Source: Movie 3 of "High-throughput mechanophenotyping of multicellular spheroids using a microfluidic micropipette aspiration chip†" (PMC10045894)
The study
The authors build a PDMS chip in which cell spheroids sit in pockets and are pulled by hydrostatic pressure into narrow channels, to measure the spheroids' viscoelastic properties.

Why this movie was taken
It is a control for possible backflow in the chip when pressure is lowered. One spheroid of MCF10A human mammary cells is filmed from above in brightfield, without any fluorescent marker, at 37 °C. The rounded pocket holds the spheroid; the straight channel above it is the aspiration channel, 50 µm wide. Aspiration pressure is 1500 Pa for the first 10 min, then reduced to 100 Pa (in Movie 4, to zero). The printed clock runs from 0 to about 20 min, 121 frames, so about 10 s apart. Scale bar 50 µm.

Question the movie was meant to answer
How do the spheroid and any part of it inside the channel change shape and position under the high pressure and after it is lowered, and how quickly?

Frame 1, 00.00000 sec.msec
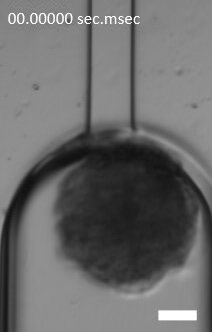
The system is a ball of MCF10A human mammary epithelial cells, non-tumorigenic cells that in other work line their cell–cell contacts with E-cadherin and form compact spheroids [PMC5707015]. In other cell aggregates, actomyosin contractility tunes both surface tension and fluidity [PMC3563668], so junctions and cortices should give this tissue short-term elasticity, while slower junction remodelling and cell rearrangement let it flow. Aspiration probes both: with 1500 Pa across the channel mouth, the part of the spheroid facing the opening should be pulled into a tongue, typically with a fast elastic entry followed by slower creep. Lowering the pressure then asks how much of that deformation was stored and recoverable, and whether the tissue retracts or stays put.

At time zero the spheroid is compact and nearly round, about 190–200 µm across, so it is almost four times wider than the channel. Its interior is dark because many cell layers scatter and absorb the light. It lies about 20 µm off the channel axis against one side of the pocket, with blurred edges that suggest it sits out of the focal plane, and it does not yet plug the mouth. No tissue tongue extends along the channel. The tissue is therefore still essentially unloaded; single surface cells, viability and junction state cannot be read here.

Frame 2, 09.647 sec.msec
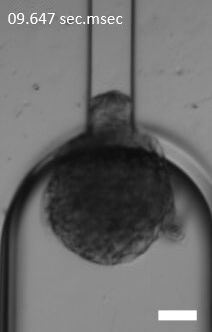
Within about 10 s the spheroid has seated itself on the mouth and sent a blunt tongue roughly 55 µm into the channel, about one channel width. Cell rearrangement and junction turnover usually take minutes or longer, so this entry is probably mostly passive: cells stretch and shear while their cortices and cell–cell junctions carry the load. One interval cannot separate an elastic jump from early creep. The tongue stays continuous with the body and ends in a rounded cap spanning the channel, as expected of a cohesive tissue under surface tension.

The body has moved toward the mouth and become centred on it, its rear advancing about 40 µm and its outline narrowing as it comes into focus. Because the spheroid started off-axis and unseated, part of this motion is transport or rotation, not strain. A small cell clump now protrudes from its flank, probably loosely attached cells exposed by turning.

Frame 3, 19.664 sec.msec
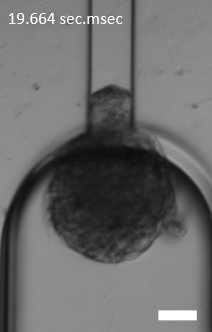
The tissue has gone from rapid entry to slower creep. The tongue gains only about 8 µm in this interval, reaching roughly 65 µm, after about 55 µm in the first ten seconds. The pressure should be unchanged, so the slowdown probably means that stretched cortices and cell–cell junctions now carry much of the load, while viscous resistance within the tissue and friction at the walls limit further entry. Delayed elastic stretch could produce the same slowing, so this is not yet evidence that cells are exchanging neighbours.

The spheroid's rear advances only about 2 µm, less than the tip, so this step is mostly deformation feeding tissue into the channel rather than transport of the whole body. The cap advances about equally at its centre and along both walls, which suggests that the tongue's sides slide rather than staying pinned. The tongue remains continuous with the body, and the small flank clump stays attached.

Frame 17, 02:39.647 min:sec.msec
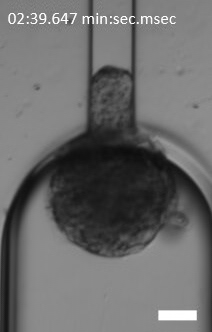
The tissue is settling from decelerating entry into slow, steadier creep, as expected of a viscoelastic solid-like response giving way to flow. The tongue gains about 27 µm in 140 s, reaching roughly 90 µm. Its speed falls from about 0.4 µm/s at first to 0.1–0.15 µm/s after the first minute or so, and it still advances at the end. Texture all along the tongue, from cap to near the mouth, advances by the same 27 µm, so tissue already in the channel slides along the walls without measurable further stretch. The slow deformation must therefore occur at or behind the mouth. Its early decline probably reflects delayed stretch of cortices and junctions there; the lasting creep is better explained by viscous flow, with junctions remodelling and cells slipping past each other, though neighbour exchange cannot be followed here.

The rear of the body advances only about 8 µm, because a slight shift of the broad spheroid can feed a narrow tongue. A small gap opens between tissue and pocket wall beside the mouth, probably where surface cells are being drawn inward. The cap stays rounded and the tongue unbroken, so cell–cell cohesion still bears the load.

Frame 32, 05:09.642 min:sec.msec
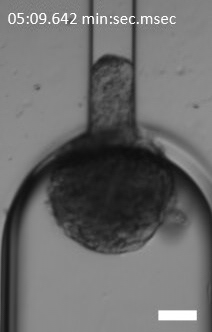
The spheroid is still creeping under what should be unchanged pressure, more like a very viscous fluid than a solid reaching equilibrium. The tongue gains about 15 µm in 150 s, reaching about 105 µm. Its speed falls only mildly, from about 0.11 to 0.09 µm/s, with no plateau or jump. The tongue still slides as one piece, its texture near the mouth advancing almost as far as the cap, so the rate is set by tissue converging into the mouth and by wall friction rather than by stretching within the channel. Such sustained advance favours slow flow, probably through junction turnover and cells sliding past one another, but a slow delayed-elastic component in the body could still contribute. Only the recovery after unloading can show how much strain is stored.

The rear of the body advances about 4 µm while one flank bulges slightly outward, so the body is flattening against the pocket as it feeds the tongue. Faint oblique streaks become clearer near the tongue's base, perhaps cells stretched as they converge through the mouth, although individual borders are unresolved. The cap remains smooth, and no cells detach from it, consistent with preserved cohesion.

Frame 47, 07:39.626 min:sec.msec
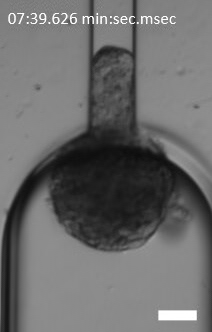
The spheroid has reached nearly steady creep. The tongue gains about 12 µm in 150 s, reaching almost 120 µm at roughly 0.08 µm/s, with little further slowing. A stretched elastic network under presumably unchanged pressure should approach a plateau, so this persistence strengthens the case for viscous flow, probably sustained by junction turnover and cells slipping past each other.

Texture moves with the cap not only at the front but along almost the whole tongue, slowing by about a tenth only beside the mouth, so the tissue in the channel still travels as a plug, sliding along the walls. New length comes from the mouth region, where tissue converges and shears; wall friction may help set the speed. Individual cells cannot be tracked well enough to show neighbour exchange.

The body's rear moves forward only about 3 µm and one flank draws slightly inward as tissue feeds the tongue. The cap remains intact and the flank clump stays attached, so cohesion still withstands the load.

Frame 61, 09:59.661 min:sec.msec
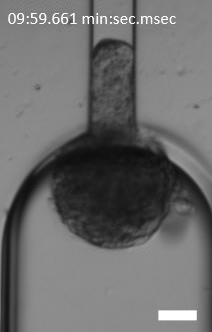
The tissue ends the loading phase still flowing, with no equilibrium reached. The tongue gains 9–10 µm in 140 s, reaching about 125 µm at about 0.07 µm/s, barely slower than in the previous interval. After ten minutes at nominally constant pressure, this near-constant rate fits a viscous response, probably with cell–cell junctions turning over and cells slipping past one another. A very slow delayed-elastic component and wall friction remain possible contributors.

Texture along the whole tongue again moves forward with the cap, so it still slides as a plug. The body keeps supplying the tongue: its rear advances about 4 µm and one flank retreats from the pocket wall by about 5 µm. The flank clump shifts slightly toward the mouth and looks rounder, probably carried and turned with the surface, although a focus change could mimic the rounding. The body's retreat leaves more of a second, out-of-focus clump in view beside it; that one does not move, so it is not part of the advancing surface. Continuity between tongue and body persists, so cohesion has held throughout loading. Recoil after the pressure drop would reveal the stored part of this strain.

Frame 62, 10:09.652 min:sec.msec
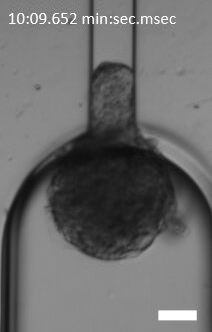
The spheroid recoils: within 10 s of the scheduled pressure drop, the tongue shortens by about 32 µm, from about 125 to about 95 µm. This mean speed of about 3 µm/s is more than forty times faster than the preceding creep and in the opposite direction, too fast for cell rearrangement to be the likely main cause. The part of the tongue that can be followed, about 65 µm behind the cap, slides back as one piece with hardly any shortening of its own. The body's texture moves back only 12–15 µm centrally, so tissue shortens between tongue and body, near the mouth where it had been converging. Stretched actomyosin cortices and cell–cell junctions there are probably releasing stored elastic strain.

The rear moves back about 15 µm and the body widens slightly, becoming rounder as its compression against the pocket relaxes. The tip retreats twice as far as the rear, so the tissue shortens along its axis and bulk transport alone cannot explain the recoil. Some backward transport may still contribute. The flank clump swings back with the surface, still attached, and the tongue remains rounded and unbroken, so cohesion survives unloading.

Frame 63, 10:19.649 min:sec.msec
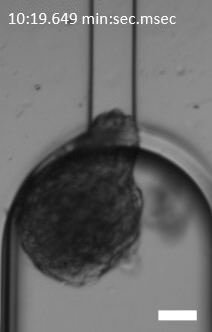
The spheroid keeps withdrawing from the channel and also swings aside. The tongue tip retreats about 65 µm, leaving roughly 30 µm inside, at 6.5 µm/s, twice the previous mean speed. Recoil under a completed pressure step should slow, but the exact moment and speed of the pressure drop are not visible; if it fell late or gradually in the previous interval, faster recoil now is expected. In the paper's companion spheroid in an uncoated chip, too, the second interval is the faster one. Sudden loss of wall grip could add to it.

The body moves back over 35 µm and sideways about 40 µm, so whole-body movement is large; rounding up away from the pocket end would push it back, and a brief flow may have helped. The blurred clump now fully exposed beside the spheroid gives no sign of such flow: it was already partly in view and has not moved, although it may be stuck. The tip retreats about 30 µm further than the rear, more than in the previous interval, so shortening continues, although turning contributes. The neck joins the body at a concave shoulder and bends without breaking, showing that cohesion persists. The cap, smooth until now, has become lumpy.

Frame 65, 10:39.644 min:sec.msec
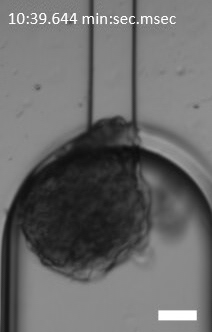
The spheroid has passed from fast withdrawal to slower shape recovery. Its tongue withdraws only about 10 µm in 20 s, leaving roughly 20 µm in the channel, and the tip slows from about 0.6 to 0.4 µm/s, after more than 6 µm/s just before. The rear no longer backs away but moves about 5 µm toward the mouth, so the two ends approach each other. Backflow carrying the whole spheroid cannot explain that; the tissue is shortening and rounding, though some turning contributes. Delayed elastic recovery of cortices and junctions, helped by tissue surface tension, is probably drawing the tongue in.

The body also swings back about 10 µm toward the channel axis, and the concave shoulder beside the neck fills in, so that shape was not permanent. The remaining 100 Pa, if that was the setting, may gently reseat the spheroid. The small flank clump travels with the surface, and the tissue stays continuous.

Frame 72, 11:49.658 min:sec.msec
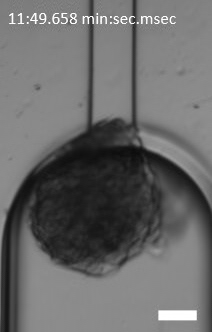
The spheroid has almost stopped recoiling and now mainly pivots about the tissue still held at the mouth. The tip withdraws only 2–3 µm in 70 s, about 0.03 µm/s, against about 0.4 µm/s just before. Most of the quickly stored strain has therefore probably been released. The roughly 20 µm cap left in the channel may be viscous deformation, tissue gripped by the walls, or tissue held by the residual 100 Pa; the frames cannot tell these apart.

The flanks swing 11–14 µm toward the channel axis and the rear somewhat further, while the neck barely moves. The blurred clump stays put, which argues against strong flow in the pocket, unless it is stuck. Straightening of the bent neck, or gentle residual suction, could drive the turn. The rear also comes 5–7 µm closer to the mouth, so slow rounding probably continues under cortical and junctional tension. The small flank clump rides along, still attached.

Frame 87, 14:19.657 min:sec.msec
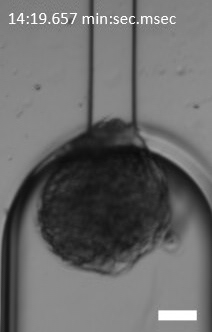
The spheroid keeps pivoting about the tissue held at the mouth, but the motion is dying away and its shape hardly changes. The flanks swing another 11–12 µm toward the channel axis and the rear about 20 µm, while the body's width stays near 170 µm and the tip shifts by only about 1 µm. Rotation therefore dominates over strain. The flank away from the pocket wall slows from about 0.13 µm/s in the first 50 s to about 0.04 µm/s afterward, as expected of a bent, viscoelastic neck straightening against friction, although weak residual suction could also reseat the body.

The tissue fills more of the corner beside the mouth on the side it swings toward, so the neck broadens there, probably by slow shape relaxation under cortical and junctional tension. The cap of roughly 20 µm persists two and a half minutes on, so any further recovery is very slow; viscous deformation, wall grip or the residual pressure could hold it. The small flank clump turns with the surface, still attached.

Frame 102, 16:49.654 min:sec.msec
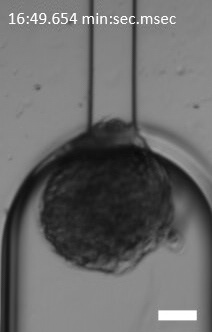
The spheroid has come close to mechanical rest, neither flowing back into the channel nor withdrawing further. Its cap, roughly 20 µm long, does not measurably move in 150 s, whereas under full pressure the tongue was gaining about 10 µm in similar intervals. In other aspirated cell aggregates, inward flow starts only when suction exceeds the capillary pressure set by tissue surface tension. The residual 100 Pa, if that was the setting, may therefore roughly balance cortical and junctional tension here, although wall grip or permanent viscous deformation could also hold the cap.

The reseating movement is fading: both flanks drift about 3 µm in the same direction, near 0.02 µm/s, about half the late speed in the previous interval, and body width stays the same. The rear no longer outruns the flanks, so simple pivoting fits less well; slight sliding or rolling probably contributes. The flank clump moves about 6 µm with the surface and remains attached.

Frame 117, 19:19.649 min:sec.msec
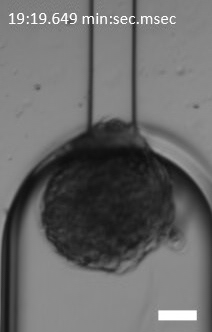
The spheroid is now essentially at mechanical rest. The roughly 20 µm cap shows no measurable movement in 150 s, while the flanks and attached clump drift only 1–2 µm, about 0.01 µm/s, in the same direction as before. Body width and rear position hardly change, so the reseating is dying out and there is no sign of continuing backflow. The light gap in the neck's corner on that side becomes fainter, perhaps as surface tissue relaxes into it, although slight rotation could do the same.

This stillness fits a balance between cortical and junctional tension and any residual pressure, but wall grip or viscous deformation could equally hold the cap. Most of the tongue left the channel within about 20 s of the scheduled pressure drop, partly by whole-body transport, so its lost length cannot be read as stored elastic strain alone. Cohesion survived the whole cycle: body, neck and cap remain continuous.

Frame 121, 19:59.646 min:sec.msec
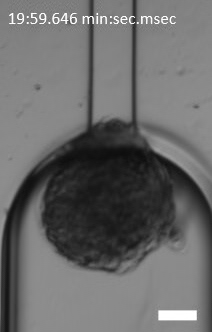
The spheroid stays at rest: over these last 40 s the cap, neck, flanks and attached clump show no movement above frame-to-frame flicker, and the mottled texture of the body keeps its pattern. Drift at the earlier 0.01 µm/s would amount to only about 0.4 µm here, so very slow relaxation could continue unseen.

Nearly ten minutes after the scheduled pressure drop, the tissue is neither drawn in nor pushed out, so the strong backward transport was a brief transient rather than sustained backflow. The cap of roughly 20 µm remains, probably held by some mix of wall grip, viscous deformation and any residual suction opposing cortical and junctional tension. Stillness does not mean the cells are inactive: cortices and junctions probably keep turning over, but their forces produce no visible net change in shape.

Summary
MCF10A spheroids probably resist suction through cortical tension and E-cadherin junctions, and yield as cells stretch and rearrange. Under the nominal 1500 Pa, this one sent a tongue about 55 µm into the channel within 10 s, while its body also moved onto the mouth. Entry then slowed: the tongue reached 65 µm at 20 s, 90 µm at 2:40, 105 µm at 5:10 and about 125 µm at 10:00, still creeping at about 0.07 µm/s. The tongue slid in as a plug, so the slow deformation lay at or behind the mouth, probably delayed stretch and junction remodelling, with wall friction. After the scheduled drop, the tongue shortened to about 95 µm by 10:10 and 30 µm by 10:20, as the body moved back and swung aside. It reached about 20 µm by 10:40, while the rear moved toward the mouth. The body then pivoted back, coming almost to rest by about 17–19 min with the cap still inside. Body and tongue stayed continuous throughout.

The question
The movie answers shape, position and timing clearly, and the cause of retreat in part. High pressure drew tissue in quickly, then steadily, without a plateau (0:00–10:00). Lowering it removed almost 100 µm of tongue within 20 s (10:10, 10:20), then 10 µm by 10:40; almost nothing followed. The tip retreated about twice as far as the rear in both fast intervals, so the tissue truly shortened, which favours stored elastic strain and rounding up. Retreat was faster in the second interval, but the timing of the pressure drop is not visible, and a companion spheroid in an uncoated chip behaved alike. An out-of-focus clump beside the body never moved, so nothing shows backflow, although the clump may be stuck. According to the authors' caption, fast retraction despite a remaining 100 Pa rules out backflow as its cause; file order supports this being that movie, but the pressure itself cannot be read from the frames. Elastic recoil and whole-body movement cannot be fully separated.

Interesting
1. The cap was smooth during aspiration and first recoil (5:09, 10:09) but lumpy from 10:19 and still ragged at the end (14:19, 19:59). Surface cells may have rounded up, buckled or been scraped by the walls. The companion spheroid, in a chip without pluronic, withdrew more gradually and kept a smooth cap, so lack of coating is not needed and speed may matter. I am fairly sure of the change, unsure of the cause. Labelling membrane and F-actin, with a viability dye, at several unloading rates would test it.

2. Tissue in the channel moved as a plug, in during loading and back out in the first recoil interval, so strain was probably stored and released near the mouth. Confidence is good for the plug motion, moderate for where strain is stored, because single cells are unresolved. Tracking sparsely labelled nuclei would map strain and reveal neighbour exchange; changing the coating would test wall friction.

3. Creep showed no plateau for ten minutes, yet most of the tongue came out within 20 s. Slow entry may therefore not be purely irreversible flow: strain could be stored slowly in the body and released quickly, or surface tension and rounding could pull flowed tissue back. Confidence is moderate, since withdrawal includes whole-body movement. Unloading after different holding times, with and without a myosin inhibitor, would separate these.

